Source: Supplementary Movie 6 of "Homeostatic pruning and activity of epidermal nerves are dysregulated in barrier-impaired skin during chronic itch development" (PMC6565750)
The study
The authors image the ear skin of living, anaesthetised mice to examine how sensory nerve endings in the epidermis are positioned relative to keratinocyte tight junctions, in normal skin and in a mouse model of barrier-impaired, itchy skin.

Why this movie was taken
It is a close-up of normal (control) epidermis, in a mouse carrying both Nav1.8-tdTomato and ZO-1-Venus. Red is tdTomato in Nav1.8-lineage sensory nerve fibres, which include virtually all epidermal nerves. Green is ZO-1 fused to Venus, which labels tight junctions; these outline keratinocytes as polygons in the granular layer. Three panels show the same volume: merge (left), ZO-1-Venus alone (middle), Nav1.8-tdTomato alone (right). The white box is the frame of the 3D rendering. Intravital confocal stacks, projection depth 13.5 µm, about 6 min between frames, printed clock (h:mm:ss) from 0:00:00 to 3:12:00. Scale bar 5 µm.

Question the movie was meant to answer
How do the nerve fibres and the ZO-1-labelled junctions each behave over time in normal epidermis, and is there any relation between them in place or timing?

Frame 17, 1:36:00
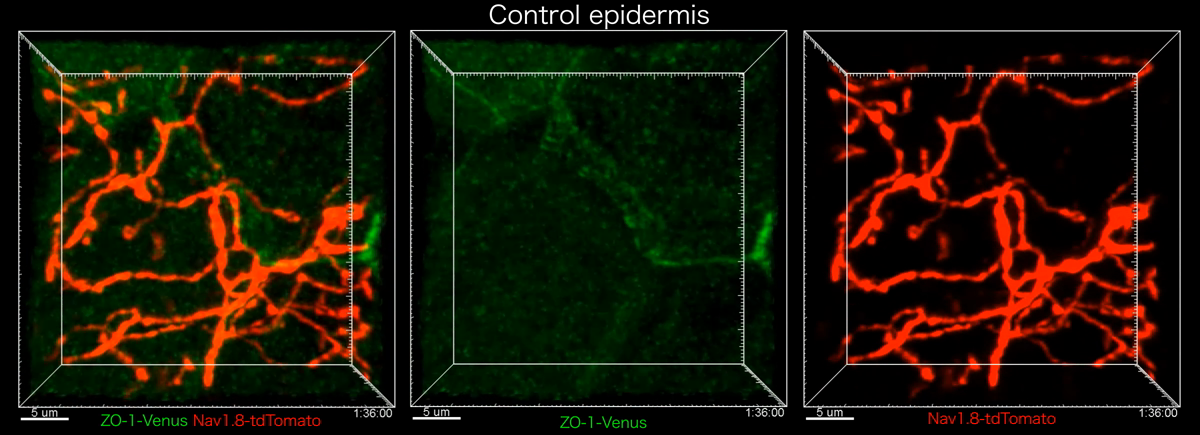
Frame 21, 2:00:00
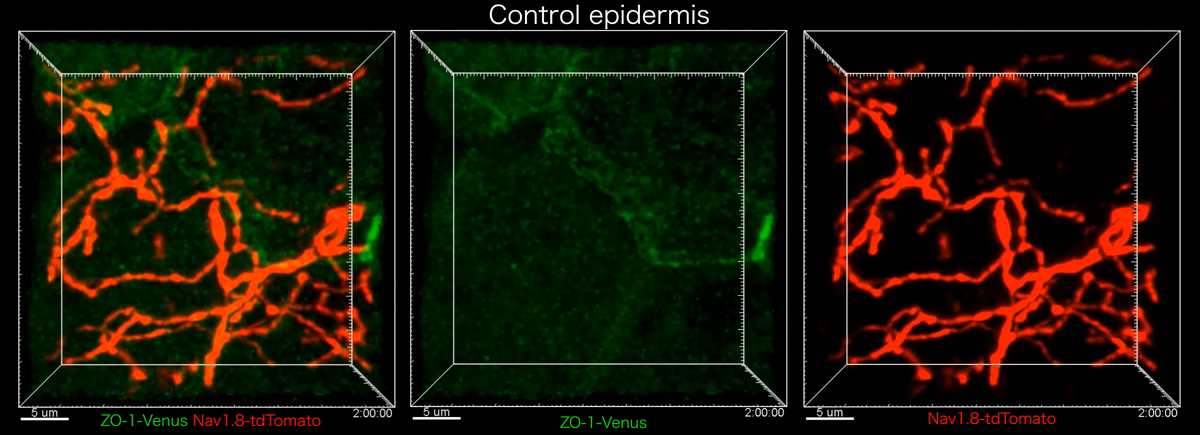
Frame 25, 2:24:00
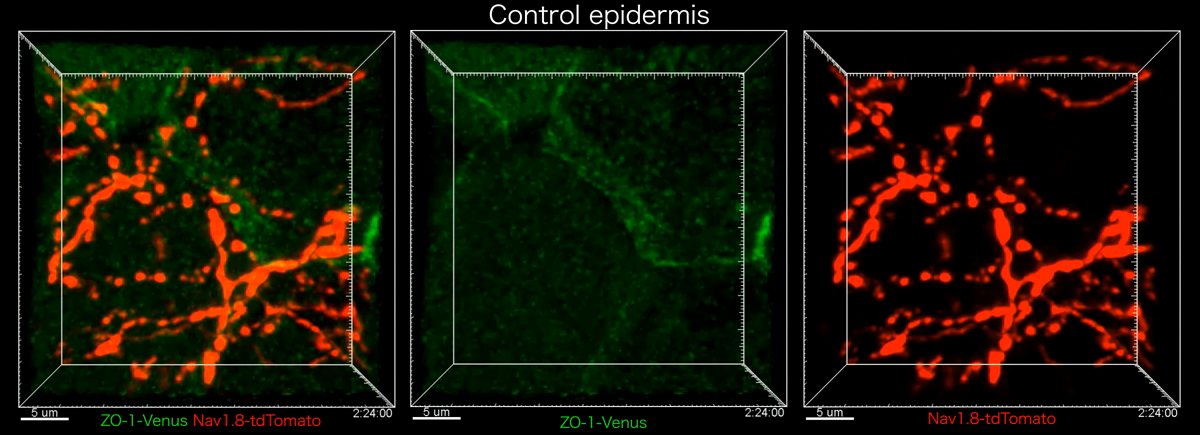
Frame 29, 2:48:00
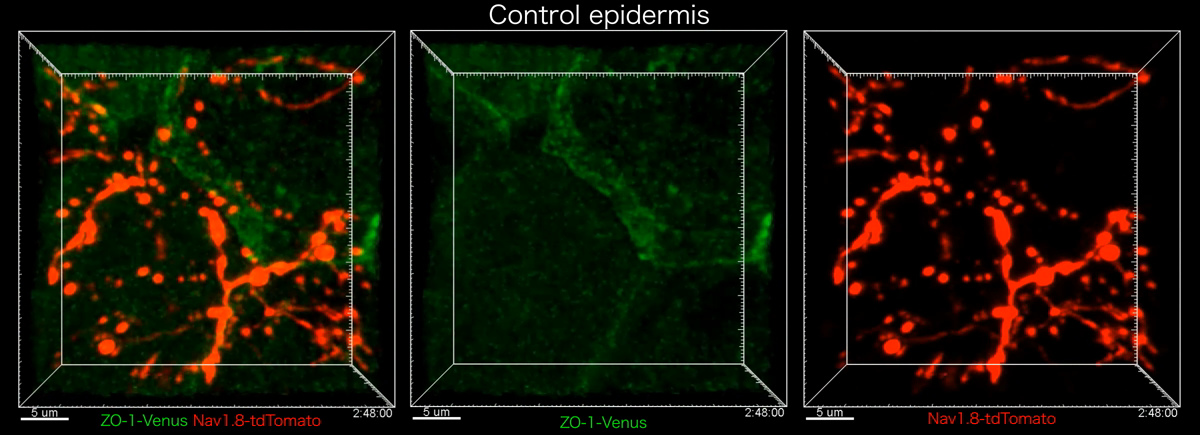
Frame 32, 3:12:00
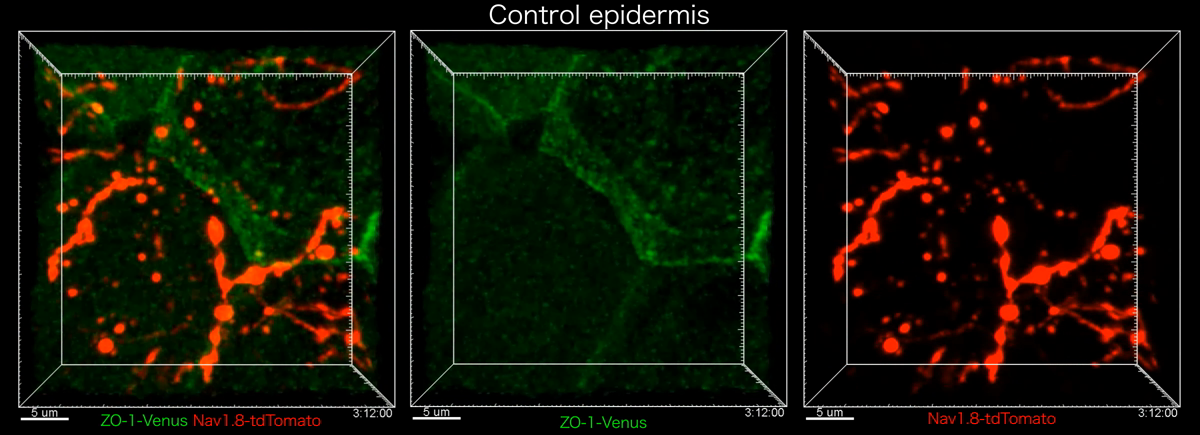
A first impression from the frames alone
Side-by-side fibres have opposite fates: one beads while its neighbour 1 to 2 µm away stays continuous. Frames: from 2:24 a row of beads lies along the outer side of the arched trunk, where a thinner parallel fibre ran, while the trunk itself stays continuous to 3:12. In the paired trunk, one limb breaks into isolated beads while the thick limb a few µm away persists. Fibres this close share laser dose and local chemistry, so a purely environmental or optical trigger fits poorly. Inference: the fragmenting pieces may all belong to one axon's arbor, or to everything beyond the cuts, interlaced with a surviving axon. Smaller calibre as the cause of vulnerability remains an alternative.

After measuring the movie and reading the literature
Cut-off nerve branches bead beside surviving ones
In one recording of living mouse skin, two nerve branches broke into beads within about 12 minutes while neighbours roughly 2 micrometres away stayed whole, and the paper's own figure already draws the beaded ones as pieces cut off from a surviving nerve.

What could not be tested comes first. The movie is a fixed projection, so whether beaded and surviving fibres belong to one axon cannot be decided, and one of two cut sites measured did not open before its branch beaded.

What is seen is clear. Sensory endings in mouse epidermis are constantly remodelled, and here part of a plexus falls apart within minutes, selectively. Both named pairs (2 of 2) have opposite fates. The outer fibre of the left arch goes from no gaps at 2:12 to 34% at 3:12, while the trunk 1.7 µm away shows none. The right limb of the central pair is half gaps by 2:24 and gone at the end, while the thick limb 2.2 µm away stays continuous until a trace of gap in the last frame. A third close pair loses both members, so opposite fates are not a rule. Registration is stable and round fragments jump from 10 to 53 in three frames, unlike the slow dimming. Beading begins at 2:18, a frame earlier than stated.

Why one and not the other? The neck joining thick limb to bridge dims at 2:12 and is broken at 2:18, as neighbouring pieces begin to bead. The paper says fibres are severed at new junctions and offcuts fragment at once, and its Fig. 4a puts a cut at this neck and draws these fibres as dashed offcut beside solid survivors. But the base of the upper branch stays bright until 2:36, after that branch has beaded, though a bright neighbour may mask it; and green at the neck shows no step. I hold cut-then-fragment at 65%.

Calibre is a serious partner. Four of four thick segments survive against three of thirteen thin ones, and the thinner member is lost in both opposite pairs. Yet some thin fibres persist and several wider ones are lost, and calibre is confounded with being upstream. A field-wide optical cause is unlikely: one of nine tiles gains many fragments.

Movies 5 and 10 match this recording. Movies 4 and 9 are separate and show local fragmentation with survivors by eye, without measured close pairs. Coexisting intact and fragmented axons are known from cut nerves (PMC549193; PMC3780720).

The finding is real, but drawn and explained in the source. Left over is that all three prunings the paper assigns to separate sites begin at 2:18-2:24; a linked event is possible, at 30%.

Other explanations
1. Two interlaced axons, one dying as a unit (about 35%; not exclusive of a cut). FOR: the outer fibre beads along its length and the adjacent trunk does not. AGAINST as sole account: the neck gap. Untested without multicolour labels.
2. Calibre alone (about 15%). FOR: 4 of 4 traced segments at least 10 px wide persisted, against 3 of 13 thinner ones (Fisher p = 0.015; hand-chosen, not independent; a mistraced hook left out). In both opposite-fate pairs the thinner member is lost, and in the third pair, where both are thin (8 and 4 px), both are lost. Segment width correlates with gap fraction: rho -0.62 at frame 25, -0.49 at 27, -0.43 (p = 0.08) at 32. Pixel AUC 0.73 at frame 27. AGAINST: two thin lower-right fibres (4.5, 7.2 px) and the top-right arc (6 px) survive, while several 8 px segments are lost. Calibre is confounded with being upstream.
3. Field-wide phototoxicity or chemistry (under 10%). AGAINST: one of nine tiles responds. A local insult acting on thin fibres is not excluded.
4. Display, focus or bleaching artefact (under 3%). AGAINST: step onset, stable registration, published stills show the same.

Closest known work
Nearest: PMC6565750 (source, opened): same event, drawn in Fig. 4a and explained as offcuts. What is left is only the measured neighbour distances, the calibre comparison and the shared timing.
PMC549193 (opened, passages): in cut mouse nerve, individual axons fragment abruptly and asynchronously after about 36-44 h, so intact and fragmented axons coexist. Differs: injury, nerve trunk, long lag.
PMC3780720 (opened, passages): laser-cut zebrafish lateral-line axons, including single axons with the rest of the nerve presumed intact; lag about 3 h, fragmentation sometimes synchronous. Differs: experimental cut, larva.
PMC10110399 (opened, passages): adult zebrafish epidermis, an intact axon marked in a panel of degenerating ones. Differs: injury, focus on debris.
PMC2805760 (not opened, listing only): laser axotomy and regrowth in zebrafish skin.

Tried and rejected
Automatic skeleton fate map: its 3-px tolerance counts some beaded parts near trunks as surviving, so traced paths were used. UR_hook trace missed its fibre (width 0) and was dropped; upper_Y_side and the lower thin loop were already partly below threshold before the event, so they do not give reliable onsets. Green at the neck: no step. Pruning2 base: no early gap, against the cut-first reading. Blob counts over the whole of Movie 4 did not pick out its small local event, so that repeat rests on viewing. Movie 9's decoded frames come in near-identical pairs, so its timing was not used.

